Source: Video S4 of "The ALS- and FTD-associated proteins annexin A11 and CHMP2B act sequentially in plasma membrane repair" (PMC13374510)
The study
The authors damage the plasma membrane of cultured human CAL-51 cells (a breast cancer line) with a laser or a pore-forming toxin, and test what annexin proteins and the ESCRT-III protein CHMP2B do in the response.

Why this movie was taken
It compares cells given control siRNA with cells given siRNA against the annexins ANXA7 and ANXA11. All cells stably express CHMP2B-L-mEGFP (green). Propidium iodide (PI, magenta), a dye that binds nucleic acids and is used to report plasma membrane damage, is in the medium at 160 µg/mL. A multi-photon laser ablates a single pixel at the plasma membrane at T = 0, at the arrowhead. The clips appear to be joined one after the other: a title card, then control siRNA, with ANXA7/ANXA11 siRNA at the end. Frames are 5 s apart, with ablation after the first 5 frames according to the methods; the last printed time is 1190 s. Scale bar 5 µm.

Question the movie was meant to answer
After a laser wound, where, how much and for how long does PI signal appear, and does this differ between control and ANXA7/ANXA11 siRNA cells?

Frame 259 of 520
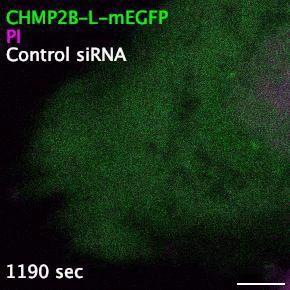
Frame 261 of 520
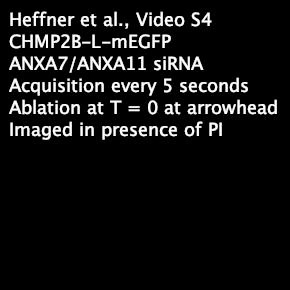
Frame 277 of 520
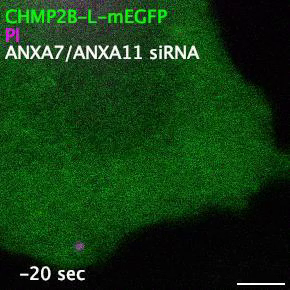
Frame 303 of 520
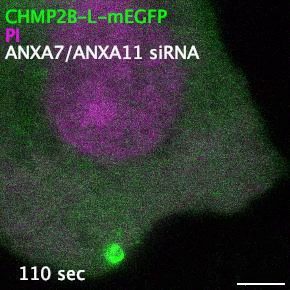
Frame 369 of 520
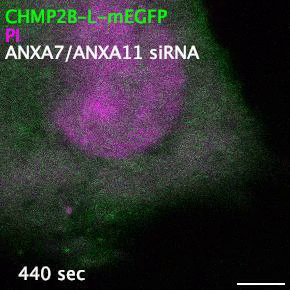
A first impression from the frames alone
A CHMP2B ring tightens in place to a solid focus after most PI entry has slowed, then disappears within tens of seconds. In the frames, CHMP2B forms a hollow ring or shell at the wound (ragged at 45 s, open-centred at 80 s). It is smaller at 110 s, filled at 150 s, and only a remnant is left by 225 s. Its centre barely moves while it shrinks. Wound PI had already halved by about 45 s, so most of the tightening follows the main influx. It is known that ESCRT-III polymers can narrow membrane necks. I infer that the ring surrounds the neck or base of a damaged bulge and constricts it, or coats a shrinking wound rim, so that ESCRT-III acts in late removal or remodelling rather than in the first plug. A faint CHMP2B streak outside the cell near 220 s fits shedding but is a single frame. The control showed only spots and a smaller focus.

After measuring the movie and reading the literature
Repair-protein ring shrinks around a laser wound
In one human cell treated to remove annexins A7 and A11, the ESCRT-III protein CHMP2B gathered as a hollow ring about 3 µm wide at a laser wound after most dye had entered, shrank to a solid spot over roughly a minute, and was gone about two minutes later.

What cannot be settled comes first. These movies hold one depletion-only wound, no membrane marker, no z-stack, no VPS4 block and no size-matched control wound. Whether ESCRT-III constricts anything, and whether annexin loss matters, is untested.

What is seen is solid for that one wound (1 of 1). CHMP2B appears as scattered puncta at 25-35 s, then gathers into a hollow ring by 45-50 s. The outer diameter falls from 3.1 µm at 45 s to 1.9 µm at 110 s and 1.6 µm at 195 s, with the centre shifting less than 0.8 µm. One enclosed hole is measured at every sampled time from 45 to 85 s and none from 95 s; a faint dip remains by eye at 105 s. Saturation hides later inner structure. The focus falls away between 200 and 230 s with no frame shift.

Timing holds for early dye entry: nuclear PI had reached 81% of its early plateau by 30 s, before the ring, and levelled at 60-90 s. It rose again after 300 s, so lasting closure is not shown. ESCRT-III arriving after the first seal is the source paper's own conclusion.

The mechanism is weaker. The outer wall travels in with the retracting cell edge while the inner wall stays still. That fits contracting damaged membrane at least as well as a squeezed neck, and a collapsing bleb is not excluded. Shedding is unsupported.

Across nine wounds, the single closed ring that fills is seen once, by eye. My enclosed-gap measure speaks against calling holes special: seven of the other eight wounds show gaps among puncta, some deeper. Narrowing to a focus is common, including in control and untreated cells. The two depleted wounds with annexin mutants show no such ring, which argues against annexin loss as the cause.

The paper prints this cell in Fig. 3G, ring at 70 s and spot at 200 s, and describes broad recruitment narrowing to a focus. The nearest other paper, in C. elegans, reports circumferential ESCRT-III at large wounds and foci at small ones. What remains new is small: a single hollow stage and its diameter course in one human cell.

One mismatch merits a check. The paper says CHMP2B is not disassembled in depleted cells; its Fig. 4A example also focuses but persists to 550 s, whereas this cell loses its focus by about 230 s. Incomplete knockdown, local z-motion, or cell-to-cell variation could explain it. One cell cannot decide.

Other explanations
1. ESCRT-III actively constricting a bulge neck, about 12%. For: single closed ring, falling diameter, small centroid shift. Against: asymmetric closure; far larger than the paper's roughly 500 nm protrusion. Needed test: fast 3D with membrane dye and VPS4 block; cannot be run.
2. CHMP2B-coated bleb or vesicle collapsing, or moving through one focal plane, about 18%. For: shell-like look, single plane, cell rounds later. Against: puncta gather first, steady shrinkage, static frame. Needed test: z-stack; cannot be run.
3. Display artefact, about 3%. Saturation and blur can fake the solid state, not the early hole (0.59 of rim).
4. Ring caused by annexin loss: cannot be judged. One depleted wound; PI entry was much larger than in control, so size is confounded, and knockdown in this cell is unknown. The two other depleted wounds without assembled annexin (S5 dLCD, R235Q) give no such ring, which speaks against it.

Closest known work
PMC13374510 (source, opened): same cell printed in Fig. 3G; narrowing to a focus and post-seal arrival reported. Left over: the single hollow ring, its measured diameter course, and early loss in this depleted cell.
PMC13762749 (opened, passages), nearest other paper: C. elegans; large wounds gather VPS-32 puncta into a circumferential ESCRT-III assembly, small wounds only a focus; it cites Heffner's wave. Differs: about 10 µm wounds, lasts over 1 h, worm, no annexin depletion.
PMC6491720 (opened, passages): ANXA7 loss impairs CHMP4B build-up and shedding in MCF7 cells; strong CHMP2B assembly here differs.
PMC13486606 (opened, passages): ANXA11 depletion blocks CHMP4B recruitment in U2-OS; differs.
PMC5696365 (abstract only): annexin A4/A6 curvature and constriction at wound edges, not ESCRT-III.

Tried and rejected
Enclosed-hole depth as a cross-clip classifier: does not separate this clip, since 7 of 8 others also show gaps above 0.1; its first version was invalid from inflated background. Radius of gyration: corrupted here by a second component (Rg rises as the focus shrinks), not used. PI in hole versus rim: not interpreted, compression colour bleed makes false red rings. Amount conserved during tightening: blocked by saturation. Size-matched control wound: none available.

